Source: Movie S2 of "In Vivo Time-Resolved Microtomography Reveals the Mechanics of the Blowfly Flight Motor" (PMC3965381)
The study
The authors use synchrotron X-ray microtomography to image inside the thorax of tethered, flying blowflies (Calliphora vicina, from a laboratory colony) and measure how the small steering muscles and the thorax move. The flies are rotated during recording, a roll stimulus, so the two wings beat with different stroke amplitudes.

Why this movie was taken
It compares five of the largest direct steering muscles (b1, b2, b3, I1, III1) on the two sides. It is a 3D reconstruction, seen from inside the thorax looking out toward the wing hinge, with other parts removed. Left panel: high-amplitude wing; right panel: low-amplitude wing, mirrored for comparison. Muscles are coloured green to blue by segmentation, not by a fluorescent marker; I1 and its tendon are dark blue. Surrounding thorax is grey. The basalare sclerite is not directly visible. Ten stages of a composite wingbeat are shown, starting at the downstroke; each pools about 600 wingbeats (mean 145 Hz, about 7 ms each). The file has more frames than stages, so playback probably repeats. No clock or scale bar; voxels 3.3 µm.

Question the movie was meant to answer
How do the steering muscles and their tendons change shape and position through a wingbeat, and does this differ between the two wings?

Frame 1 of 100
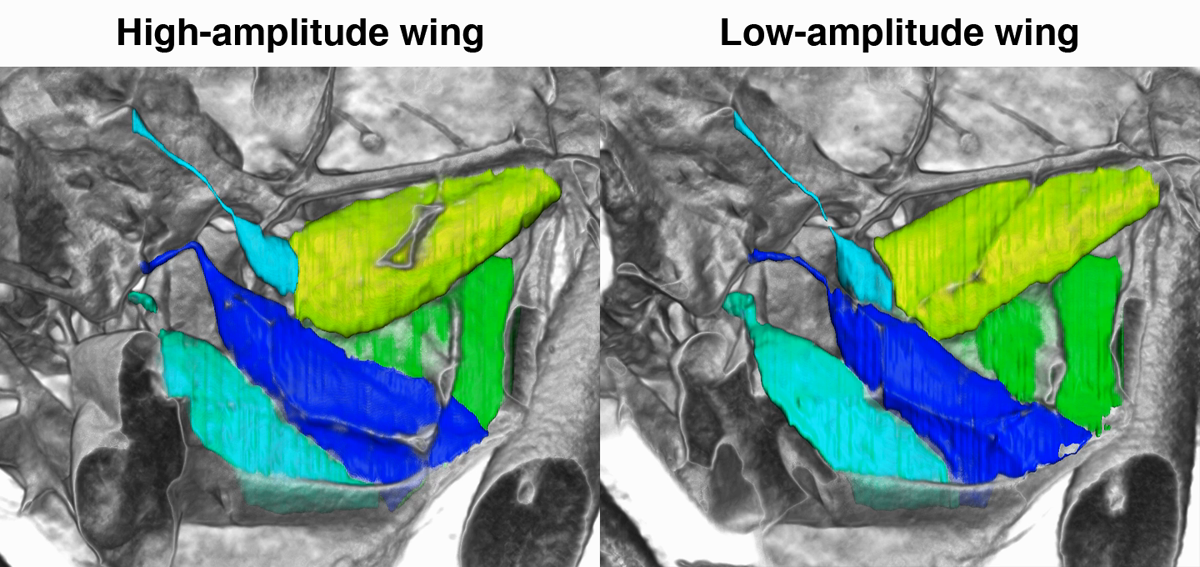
The blowfly's flight motor has two muscle systems. Large power muscles, removed here, deform the thorax and so drive the wings indirectly; in flies they are stretch-activated and contract without one nerve impulse per stroke. The small steering muscles shown here are instead timed by motor neurons, and pull through tendons on the hinge sclerites. From other work, b1–b3 act on the basalare, I1 on the first axillary sclerite and III1 on the third. Because the power muscles drive both sides together, the fly probably turns largely by changing how these small muscles stiffen, brake or redirect the hinge. The roll stimulus elicits that asymmetry, so the two sides can be compared through an averaged stroke of about 7 ms.

At the start of the downstroke, the I1 belly narrows into a tendon that bends sharply before reaching the hinge on both sides. The high-amplitude side forms a pronounced elbow, while the low-amplitude tendon takes a flatter path before turning down to its muscle. A bend could mean slack and compression, or just routing around the hinge; one stage cannot tell, nor reveal which muscles are active. The slender tendon above I1 looks nearly straight on both sides, consistent with tension but not proof of it.

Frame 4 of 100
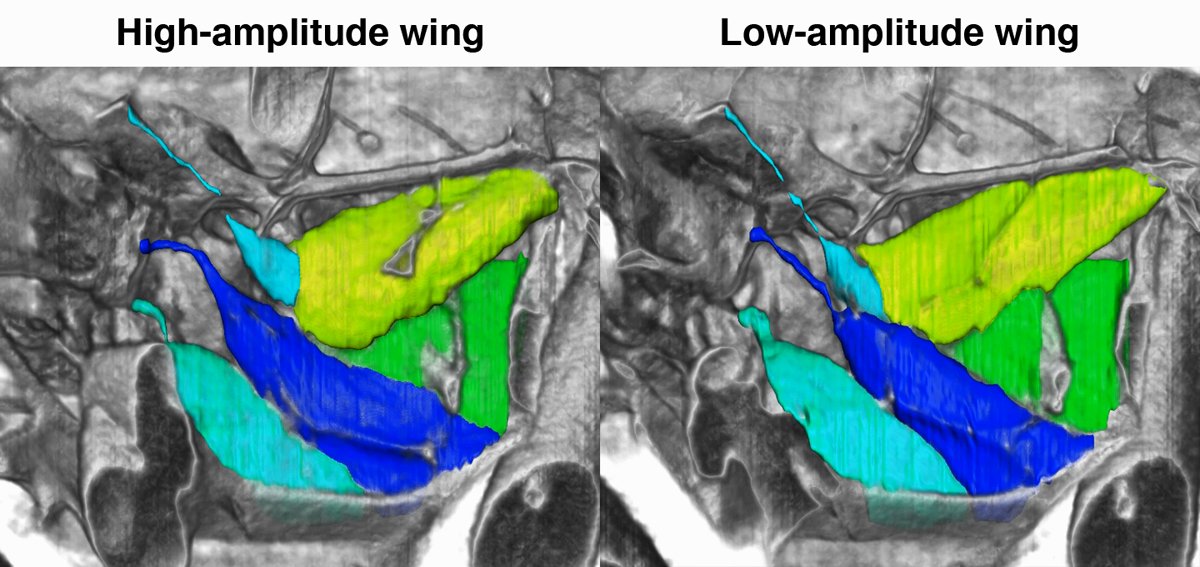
As the downstroke proceeds, the hinge end of the I1 tendon moves away from the muscle belly and the tendon unbends. On the high-amplitude side the pointed elbow opens slowly at first and then faster into a shallow arch as the tip rises; on the low-amplitude side the tendon ends up nearly straight. Because the bend changes shape within about 2 ms (one frame per stage), fixed routing around the hinge cannot explain it all. The tendon probably folds when the first axillary sclerite approaches the muscle, then gives up its slack as the sclerite moves away.

A straight tendon can transmit pull, so the low-amplitude I1 may be loaded earlier, consistent with this muscle restraining that wing. Shape alone cannot separate active contraction from passive stretch. The I1 belly shifts but barely changes length. The large low-amplitude muscle above it, probably the basalar muscle b1, does more: its hinge-facing end advances toward the hinge almost as far as the I1 tip rises while its far end hardly moves, so the hidden basalare is probably stretching it. The gap appearing in the slender upper tendon is probably lost segmentation or occlusion, not rupture.

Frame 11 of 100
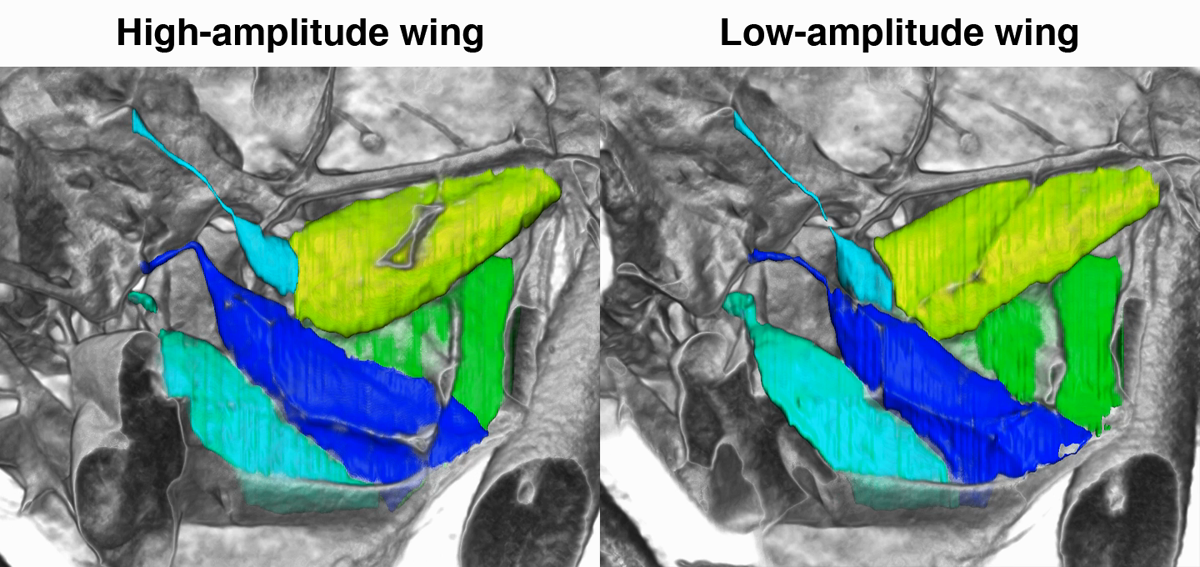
The I1 tendon completes a cycle of tightening and folding. Both tendons become nearly straight around the middle of the beat, the high-amplitude one slightly later, as their hinge ends reach farthest from the bellies. The hinge ends then swing back, probably during the upstroke, and the high-amplitude tendon folds into a sharp elbow while the low-amplitude one makes a shallower bend.

This reversal supports buckling: a slender tendon can transmit pull but gives way when the sclerite moves back faster than the muscle takes up slack. I1 can therefore restrain the hinge for only part of the beat. A commentary on this study describes the same buckling while the wing is raised above its hinge, and infers that I1 limits the bottom of the downstroke (PMC3965378). Less folding on the low-amplitude side fits a more tensioned muscle, but activation and force are not visible, and nothing here shows I1 absorbing energy.

The present shapes are those of the starting stage, so the ten-stage composite is repeating rather than showing an independent second beat. The upper tendon's gap closed during the beat, which fits lost segmentation rather than rupture.

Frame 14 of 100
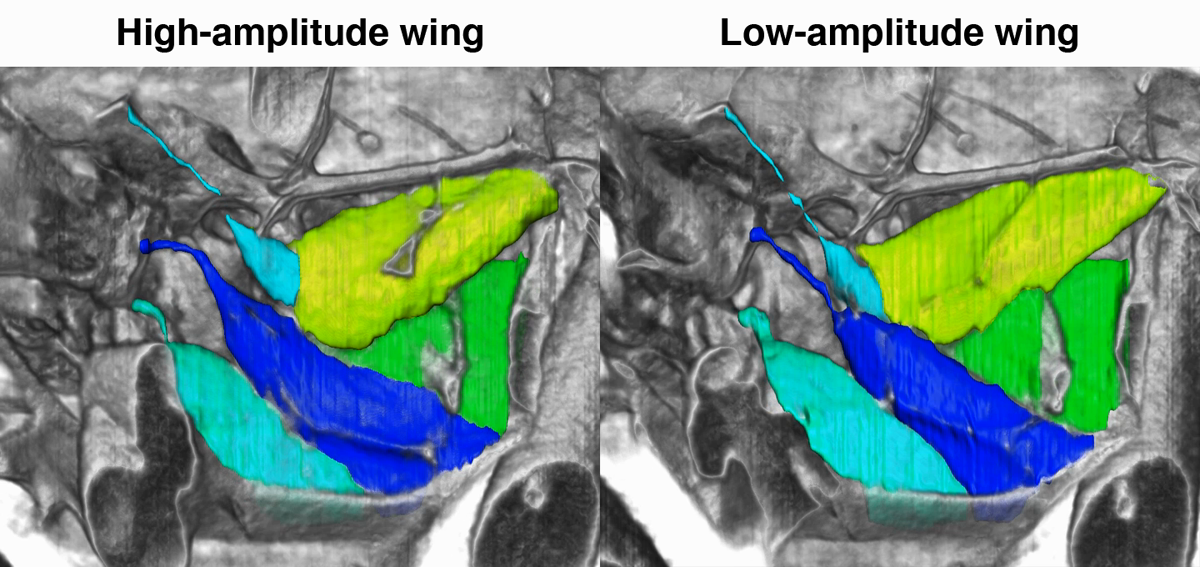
The I1 tendon goes through early-downstroke unfolding again. This is almost certainly the same composite replayed, so it adds no independent evidence that the motion repeats from beat to beat. Over about 2 ms (at one stage per frame), the hinge end rises on both sides: the high-amplitude elbow opens into a curve, while the low-amplitude tendon becomes nearly straight.

I1 is not the only muscle with a flexible tendon. On the high-amplitude side, the muscle below I1 has a hooked tendon that relaxes into a gentler curve, while its low-amplitude counterpart is less hooked. Its slack probably also varies as the hinge moves, although its route around the sclerite could account for some of the curvature.

One caution to the earlier reading: less I1 folding on the low-amplitude side fits greater tension, but smaller sclerite travel under a smaller stroke could also produce it. The upper tendon's gap returning at this stage again points to segmentation or occlusion.

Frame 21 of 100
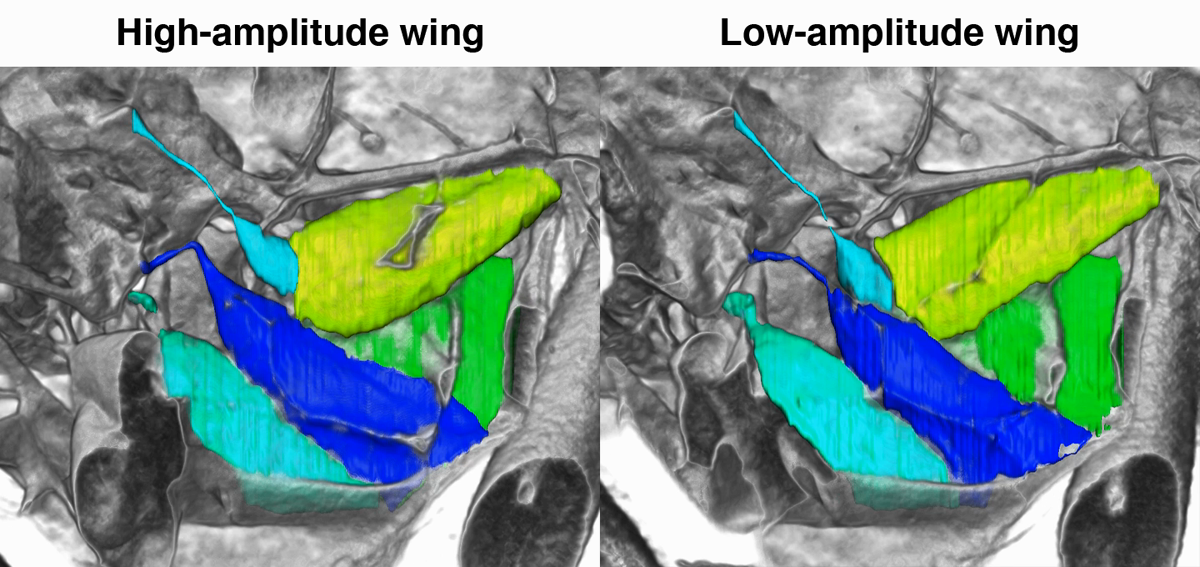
The I1 tendon goes from taut to folded again as the first axillary sclerite, its probable attachment, moves away and returns. The low-amplitude tendon straightens first and the high-amplitude one follows about one stage later. Both stay nearly straight for a few stages before their hinge ends drop back. The high-amplitude tendon then arches and creases into an elbow, while the low-amplitude one bends less. Its brief gap when stretched thin on both sides is lost segmentation.

While the tendon is straight, the upper end of the I1 belly sits slightly farther from the hinge, but its neighbours shift the same way. The deforming thorax probably carries them together, so this is not clear evidence of contraction; nor is belly stretch obvious, so energy absorption by I1 is not shown.

On the high-amplitude side, the muscle below I1, probably III1, does not fold in step with I1. Its short tendon is kinked while I1 is taut and drawn into a longer hook as I1 folds, and its tip travels with its own belly, so its attachment probably follows a different path. The return to the starting shape is another ten-stage replay.

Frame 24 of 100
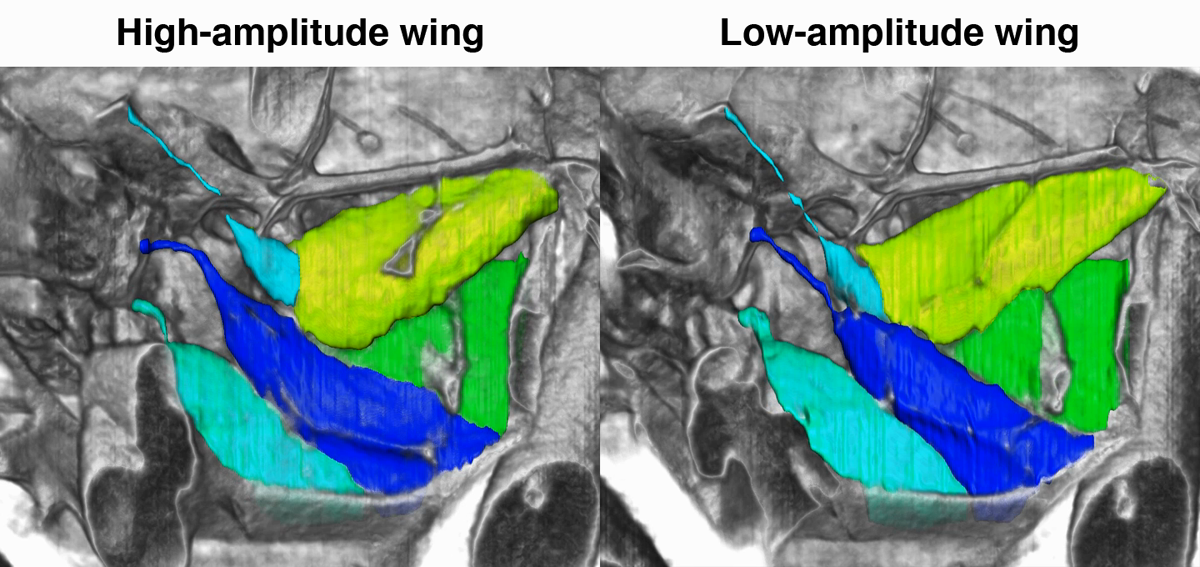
The hinge again releases the folded I1 tendon at the start of the downstroke, in the third replay, so the sequence adds detail rather than independent evidence. Unfolding starts slowly: both tendons barely change over the first stage, then open over the next two. The high-amplitude tendon passes from an elbow to an arch with slack remaining, while the low-amplitude one becomes almost straight. This lag fits a sclerite slowing and reversing direction near the stroke turnaround, then accelerating away from the muscle.

The probable III1 tendon on the high-amplitude side keeps its hook until late, then relaxes as I1 opens, though its tip moves with its own belly rather than with the I1 tip.

On the low-amplitude side, the hinge-facing end of the large muscle above I1, probably b1, advances toward the hinge while its far end hardly moves, lengthening it by roughly 5–9% in this view. The end of the slender-tendoned muscle that abuts it moves the same way, while the I1 and probable III1 bellies move the opposite way. A simple tilt of the thorax cannot give both, so the basalare, hidden near that junction, is probably moving and stretching b1.

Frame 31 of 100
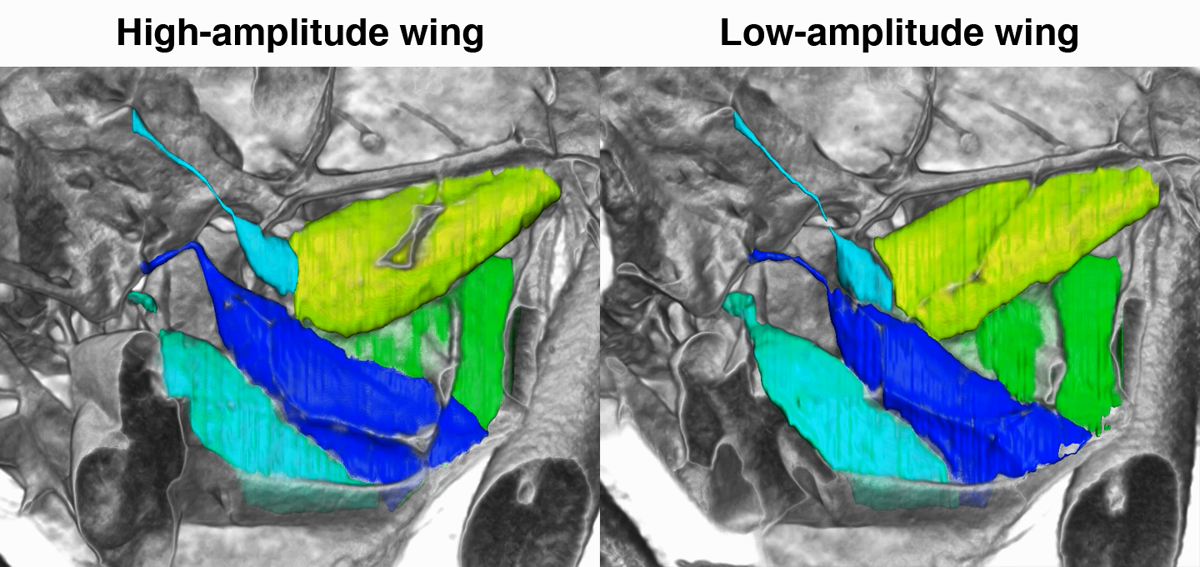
The first axillary sclerite finishes its excursion and returns, so the I1 tendon goes from taut to buckled, again in a replay of the composite. The low-amplitude tendon is already straight at the outset and the high-amplitude one joins it a stage later. Both stay straight around the probable change from downstroke to upstroke, then fold within about two stages (roughly 1.4 ms), the high-amplitude tendon ending in the sharper elbow. I1 can therefore pull on the low-amplitude hinge for slightly longer, though a taut shape does not measure force.

The probable III1 behaves differently: on the high-amplitude side, its tendon tip and upper belly shift largely together, and its tendon is kinked while I1 is taut.

The probable b1 is strained cyclically on both sides, but not in step. The hinge-facing end of the high-amplitude muscle retreats farthest just after mid-beat; on the low-amplitude side it retreats farther and turns back about two stages later. A commentary on this study reports a lag of about a quarter of a wingbeat on the low-amplitude side for b1 and its antagonist b3, and relates the side differences in strain to how the basalare moves: up and down on the high-amplitude side, rotating on the low-amplitude side (PMC3965378).

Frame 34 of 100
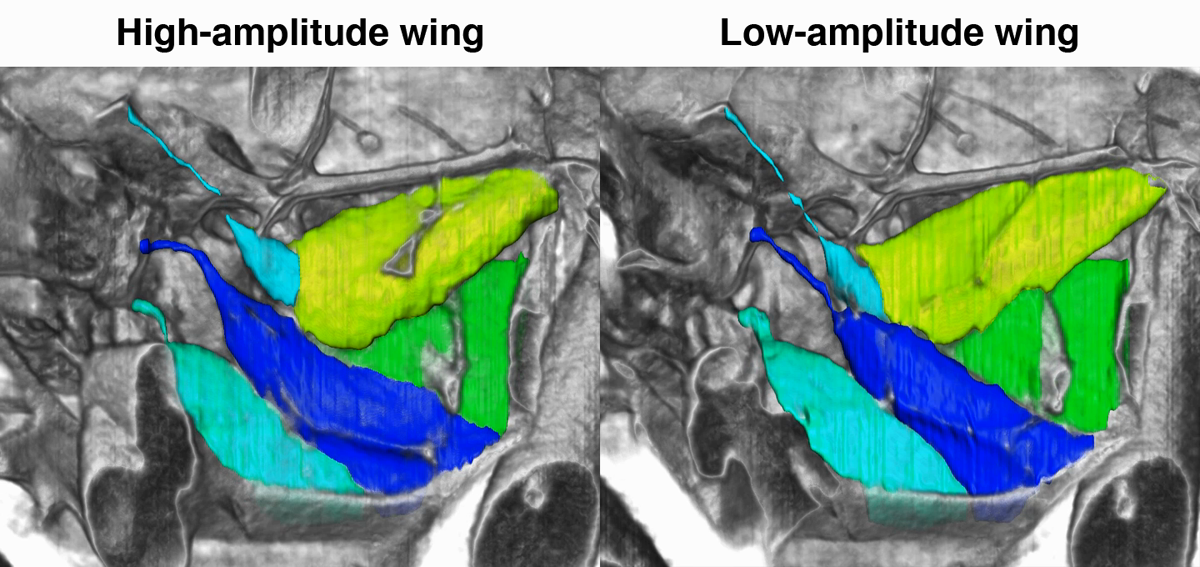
The hinge lets the I1 tendon out again as the downstroke begins, in a fourth replay, so the matching timing is no independent test. On the high-amplitude side the elbow persists for two stages, then rounds into an arch; the low-amplitude tendon unfolds sooner and ends almost straight. The probable III1 tendon on the high-amplitude side again relaxes its hook late; its initial gap closes within a stage, so the tendon is not broken.

The low-amplitude b1 is again drawn longer. Its hinge-facing end advances toward the hinge while its far end stays nearly fixed, and the neighbouring I1 and III1 bellies shift the opposite way. The basalare is probably pulling the muscle longer, which would let an active muscle absorb energy; b1 on the low-amplitude side is indeed reported to do such negative work (PMC3965378). Activation itself is not visible here, and segmentation of the muscle's edges could exaggerate the change.

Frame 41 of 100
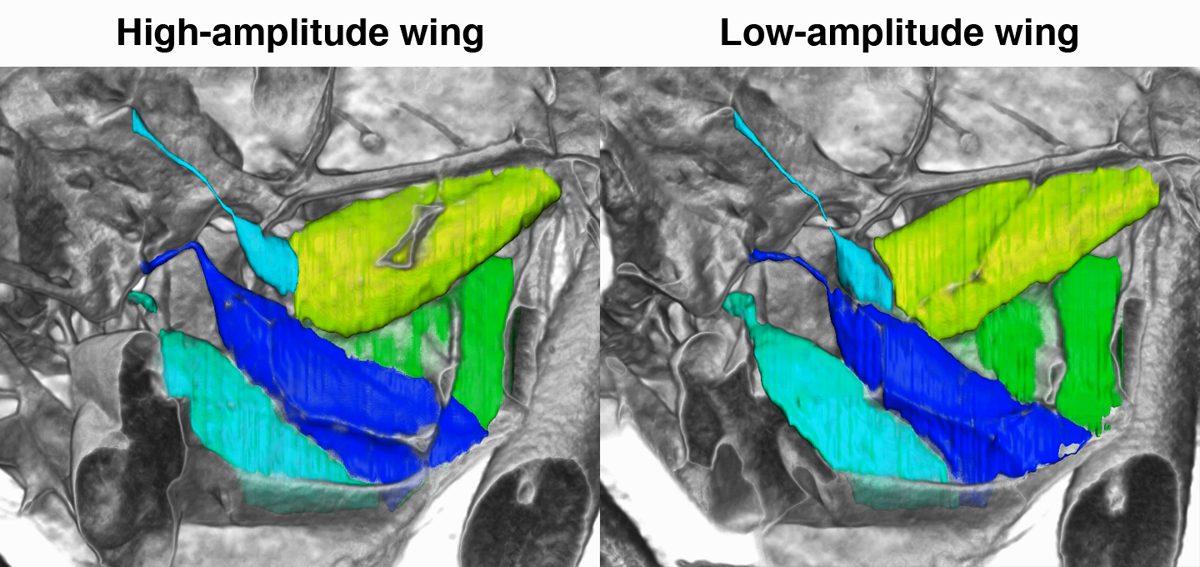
The first axillary sclerite pulls the I1 tendon taut and then returns, so the tendon folds again, most likely in the fourth replay. The collapse is abrupt: both tendons are still straight in mid-beat, bend within about 1.4 ms, and then deepen slowly. The high-amplitude tendon creases near the belly while its outer part stays fairly straight and tilts toward the hinge end. That suggests localised buckling of a stiff strap pushed from its end, not a cord going limp along its length; the low-amplitude tendon bends less sharply.

The probable III1 on the high-amplitude side follows another path. Its tendon tip and upper belly shift together away from the hinge while I1 is taut, then return, consistent with attachment to a different sclerite.

The low-amplitude basalar muscle's hinge-facing end retreats while its far end barely moves, and it remains short at the end. The high-amplitude muscle retreats less and recovers. This supports cyclic strain with a side difference, although edge segmentation and occlusion still limit confidence, and shortening alone does not show activation.

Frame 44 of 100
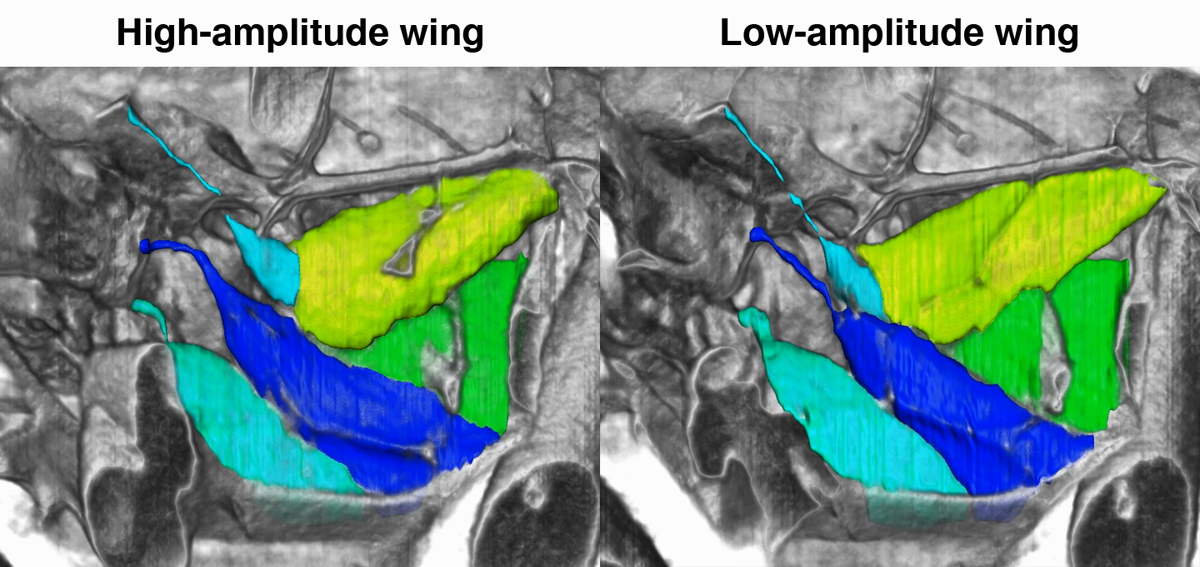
The hinge pays the I1 tendon out again at the start of the downstroke, in a fifth replay, so the timing is again not independent evidence. On the high-amplitude side, the tendon's outer segment swings upward about the existing crease, going from tilted toward the hinge end to nearly level. Its length looks similar and the crease stays close to the belly until it rounds into an arch at the last stage. This supports a stiff strap bending at a preferred weak spot; the first axillary sclerite probably takes up the fold before it can load the muscle. The low-amplitude tendon is almost straight a stage earlier.

The low-amplitude b1 lengthens through these stages as its hinge-facing end advances and its far end stays nearly fixed, while the nearby I1 and probable III1 bellies shift away from the hinge. The high-amplitude b1 advances only slightly, for one stage, and then starts to retreat. The two muscles therefore differ in phase as well as in extent: the high-amplitude one is passing its longest point while the low-amplitude one is still being stretched. Activation remains unseen.

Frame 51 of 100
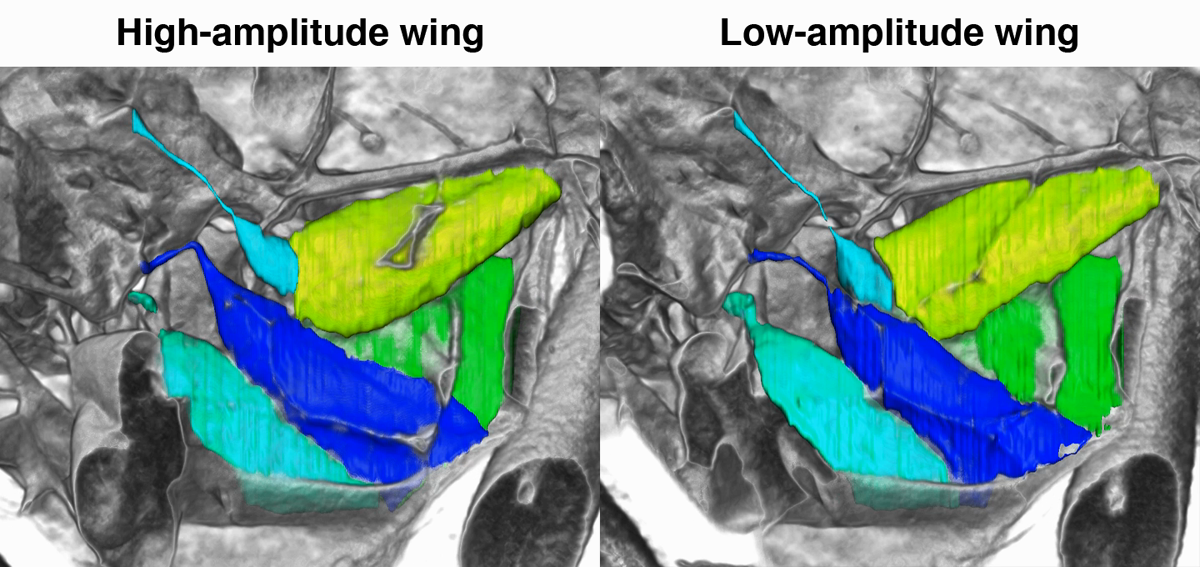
The thorax and hinge now close on the I1 tendon from both ends. While the tendon is taut, the upper I1 belly and its neighbours sit farther from the hinge on the high-amplitude side. As the sclerite end drops, those bellies shift back toward it, so thoracic deformation probably adds to the slack I had credited mainly to sclerite motion. Most of the fold forms within two stages (about 1.4 ms); the high-amplitude outer segment then tilts slowly into an elbow, while the low-amplitude tendon stays less bent.

The slender-tendoned muscle above I1 is a useful contrast. The far end of its tendon hardly moves, and the tendon stays nearly straight while the muscle's lower end is drawn away and returns, so the whole unit lengthens and shortens, by roughly 10–15% of its apparent length over a full beat; buckling is not the fate of every thin tendon here. It is probably b3. Its lower end meets b1 near the hidden basalare, its tendon runs back past the hinge to the upper thorax, and on each side it is long when b1 is short. That suits the reported antagonism, with b1 pulling the basalare forward and b3 pulling it back (PMC3965378). The muscle below I1, which lies behind it in the thorax, then remains the best candidate for III1. The end point is the starting stage of the composite again.

